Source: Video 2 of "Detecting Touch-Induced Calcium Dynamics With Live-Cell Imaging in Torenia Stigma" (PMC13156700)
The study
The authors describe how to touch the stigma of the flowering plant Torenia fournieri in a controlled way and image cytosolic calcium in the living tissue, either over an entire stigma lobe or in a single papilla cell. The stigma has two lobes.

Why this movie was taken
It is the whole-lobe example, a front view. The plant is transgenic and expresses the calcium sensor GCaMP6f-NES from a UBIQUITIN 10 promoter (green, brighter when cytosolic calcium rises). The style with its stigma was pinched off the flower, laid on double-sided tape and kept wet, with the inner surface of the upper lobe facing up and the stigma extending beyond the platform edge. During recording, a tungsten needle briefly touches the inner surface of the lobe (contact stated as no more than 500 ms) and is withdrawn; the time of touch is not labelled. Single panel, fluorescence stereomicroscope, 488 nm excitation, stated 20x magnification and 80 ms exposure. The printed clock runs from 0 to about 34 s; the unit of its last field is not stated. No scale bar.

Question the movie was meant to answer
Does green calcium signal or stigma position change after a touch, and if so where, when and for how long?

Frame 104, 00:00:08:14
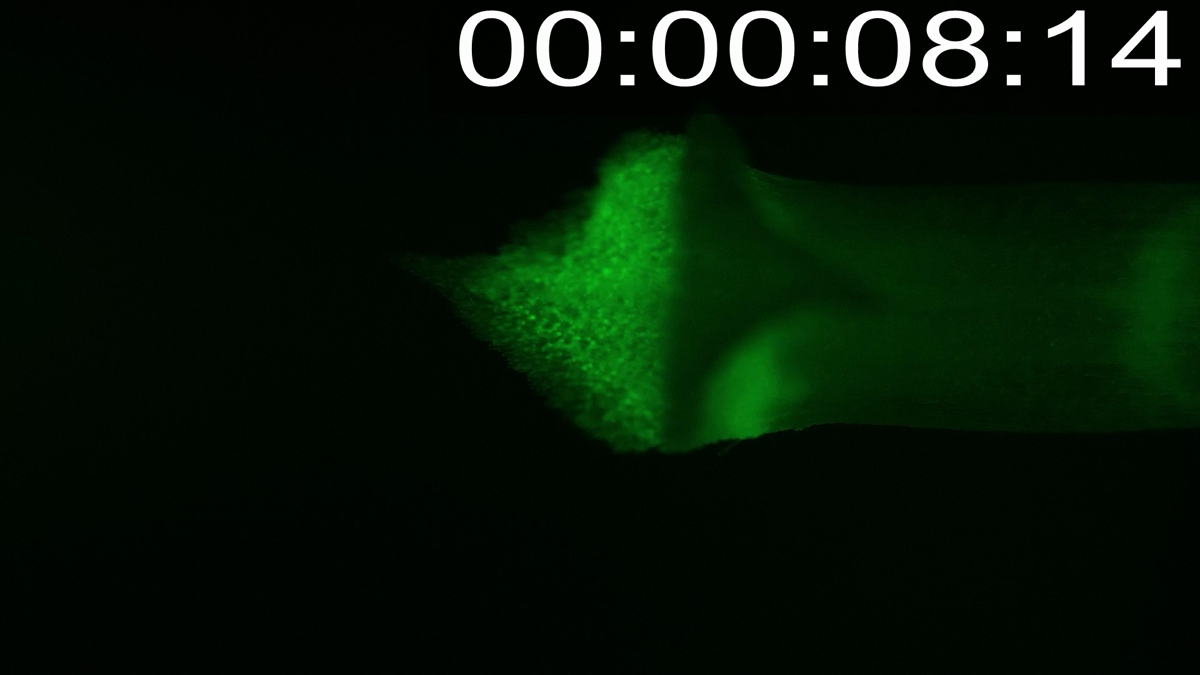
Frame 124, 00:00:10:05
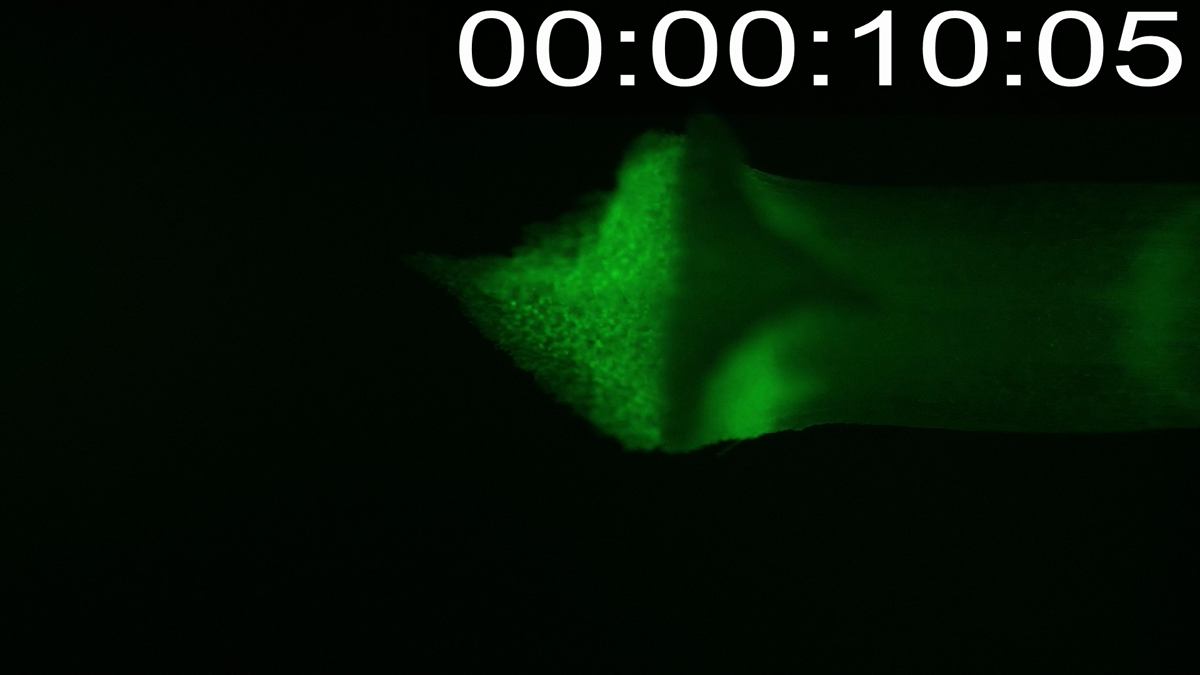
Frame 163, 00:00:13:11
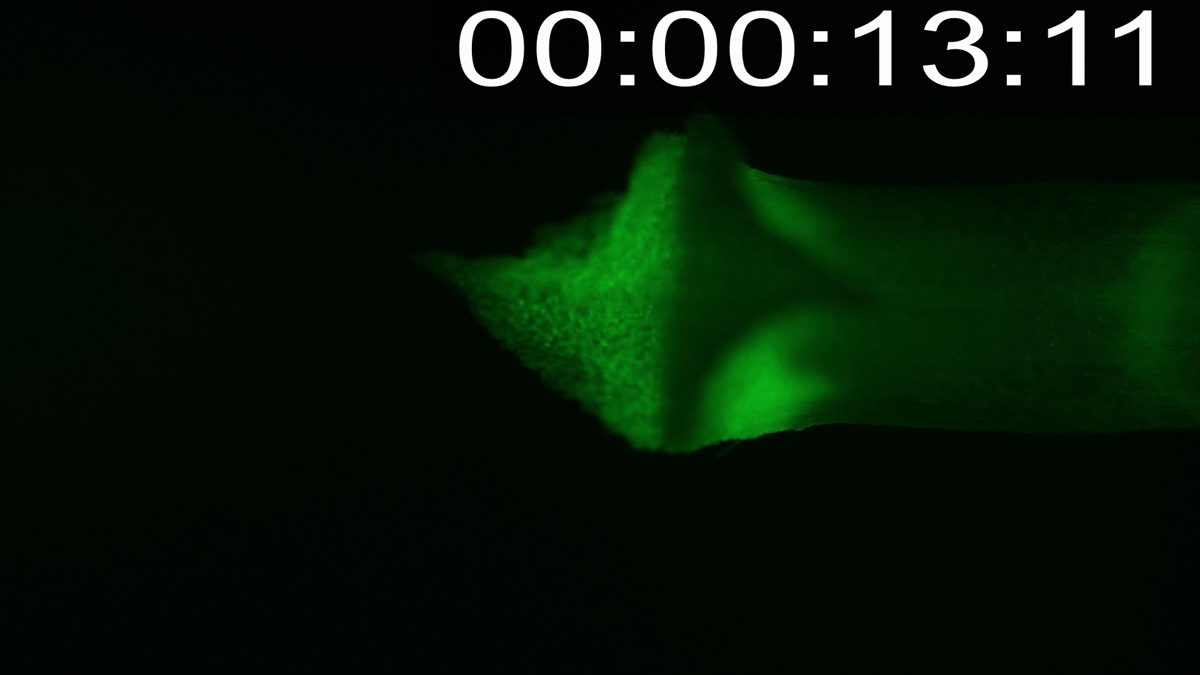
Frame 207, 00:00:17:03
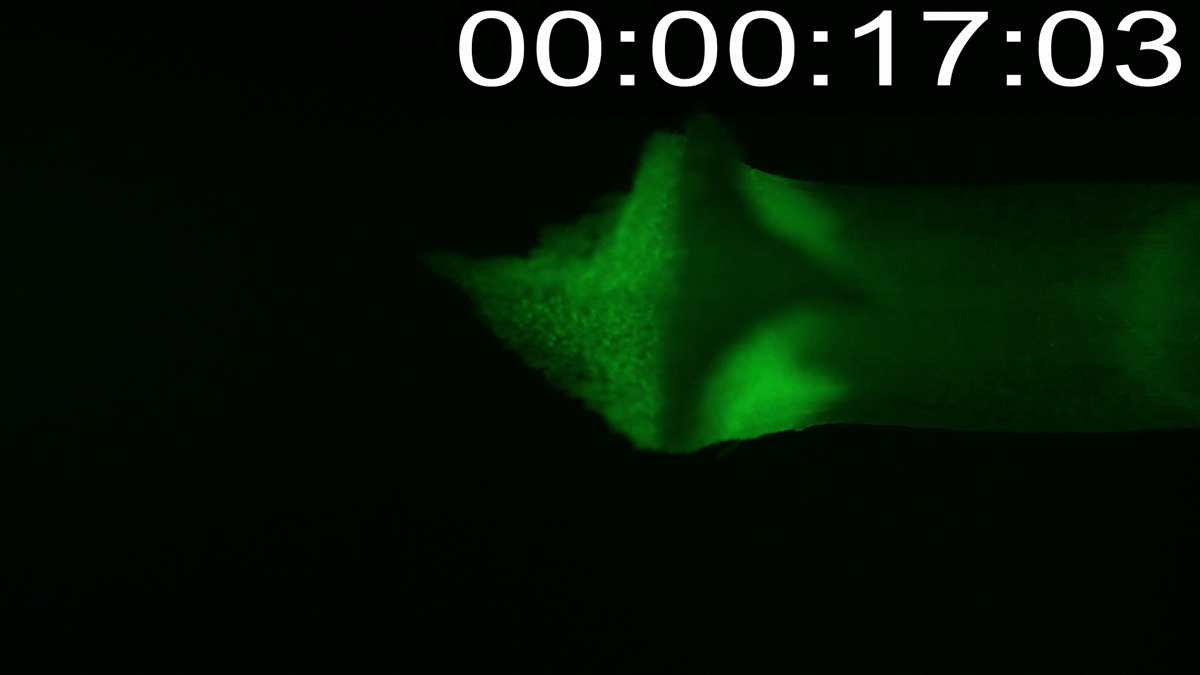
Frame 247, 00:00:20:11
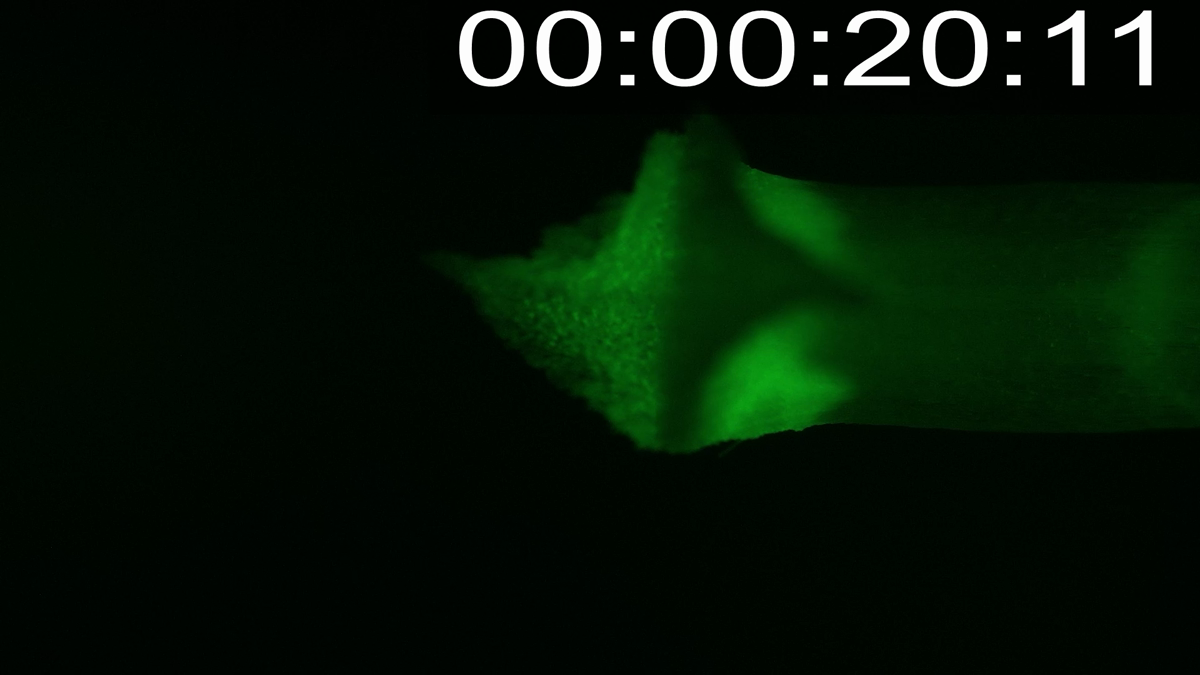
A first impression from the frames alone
The basal front slows as it advances. Seen: the edge moves clearly between about 7:22 and 13 s, then only creeps until 34 s, while tissue behind it peaks and fades. Known: a self-renewing wave tends to keep its speed, whereas diffusion from a source slows with distance. Inference: a released messenger, water or pressure redistribution, or a decaying relay fits better than a fully regenerative calcium wave. This could separate a fast mechanical or electrical phase from a slow chemical one.

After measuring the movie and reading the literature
Touch calcium front slows as it enters style
In one Torenia stigma touched with a needle, a calcium signal spread from both sides of the lobe base into the style and slowed about ten-fold over 25 seconds, as touch-triggered calcium waves are already known to do in Arabidopsis leaves.

What could not be tested comes first. This is one stigma and one touch; the only other imaging movie shows a different region; no blocker, cut, wash or electrical recording exists; and the parent Torenia paper could not be opened. Cause and generality are therefore open.

What is seen is solid. After the needle bends the lobe at about 6 s, the papillate surface brightens within a few frames and a small spot lights at the needle-side corner between lobe and style. From about 8 s the signal spreads along the style flank, and a second patch grows on the far side. The style-side edge slows in both patches, in 10 of 10 lines drawn across them, from 11-22 px/s to 0.4-1.3 px/s. Normalising every point to its own peak does not remove this: on the needle-side line the half-rise moves from 10.4 to 24.9 s between 50 and 120 px, with lengthening steps. Constant speed is the worst arrival fit in 9 of 10 lines; in one line, y 360, the three fits are equal. Style landmarks move less than a pixel from frame 80. The slowing is gradual and the edge has not stopped when the movie ends.

The first reader's inference is partly supported. A uniform self-renewing wave is disfavoured, since speed and amplitude both fall. Beyond that the movie does not choose. Linear diffusion fits poorly, but a diffusing agonist read through an adapting threshold fits well in both patches, R2 0.94-0.95. Two measurements sit badly with it: the raw edge narrows in 10 of 10 lines whereas the models broaden, and the coefficient needed is far above the 116 um2/s fitted in Arabidopsis, on either of two conflicting scale readings. The narrowing could simply reflect weaker responses farther out, because its locally normalised form was mostly unmeasurable. A fixed anatomical limit is clearly preferred in only 3 of 10 lines and in none on the far side. A split into electrical and chemical phases is untested; only a quick response followed by a slower spread is visible.

The source paper shows the growing patches in Figure 3A and its graphical abstract but measures only the lobe. Slowing touch-triggered calcium waves, with the same argument for a dissipating process, were reported in Arabidopsis in PMC9586480. What remains new is the place, the faster start and the narrowing edge, in a single stigma. Several stigmas, longer recordings, and a cut or wash ahead of the front would separate messenger, relay and tissue limit.

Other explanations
1. Anatomical or responsiveness limit slowing an otherwise regenerative relay. For: the fitted limit beats the x-squared law clearly in 3 of 10 lines (y 380, 390, 400), amplitude falls with distance, edge narrows. Against: the limit is not clearly better in 7 of 10, including 4 of 4 far-side lines; no stop is reached. About 0.2.
2. Uniform fully regenerative wave at constant speed: worst arrival fit in 9 of 10 lines. About 0.04. 
3. Pressure or water redistribution: the lobe tip also shifts with slowing kinetics (later tip registration unreliable); no pressure measured. About 0.1.
4. Artefact (movement, fading peak, baseline, display, glare): landmarks within 0.8 px, local normalisation and two baselines agree, no saturation. A uniform rise of about 0.1 dF/F ahead of the front is probably glare or shift and lies below the contours used. About 0.03.
The rest is unassigned.

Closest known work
PMC9586480 (opened; Arabidopsis): touch (n = 13) and wounding (n = 11) trigger local calcium waves with a travelling peak that 'slowed with time', initial touch speed 11.8 um/s; explained by amino acids diffusing in the apoplast and acting on GLR3.3; wound glutamate front follows t^0.494 with D 116 um2/s. Same: touch, slowing, travelling peak, limited range, and the same inference that slowing indicates a dissipating process. Left as new: the place (Torenia lobe bases and style flanks, away from the needle), a faster early front (about 4-11 times on the two scale readings) and the narrowing raw edge, all in one stigma.
PMC13156700 (source, opened): shows but does not measure it.
PMC8904797, PMC10511701, PMC9663552 (search abstracts only): touch-triggered calcium waves from Arabidopsis trichomes, from leaf tips, and calcium with electrical signals in Mimosa.
PMC12238511 (parent Torenia study): could not be opened.

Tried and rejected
Drift as cause. Fading peak as cause (local normalisation). Baseline choice. Linear diffusion with or without loss. My own draft claims, withdrawn: that plain diffusion is disfavoured outright (threshold readout fits at R2 0.94-0.95); that the front stalls at a fixed boundary (still moving in 10 of 10 lines; limit fit clearly better in only 3 of 10); that constant speed is worst everywhere (9 of 10). The Figure 2 scale bar as sole scale (conflicts with Figure 1D). Video 3 as a repeat (wrong region, movement relief).

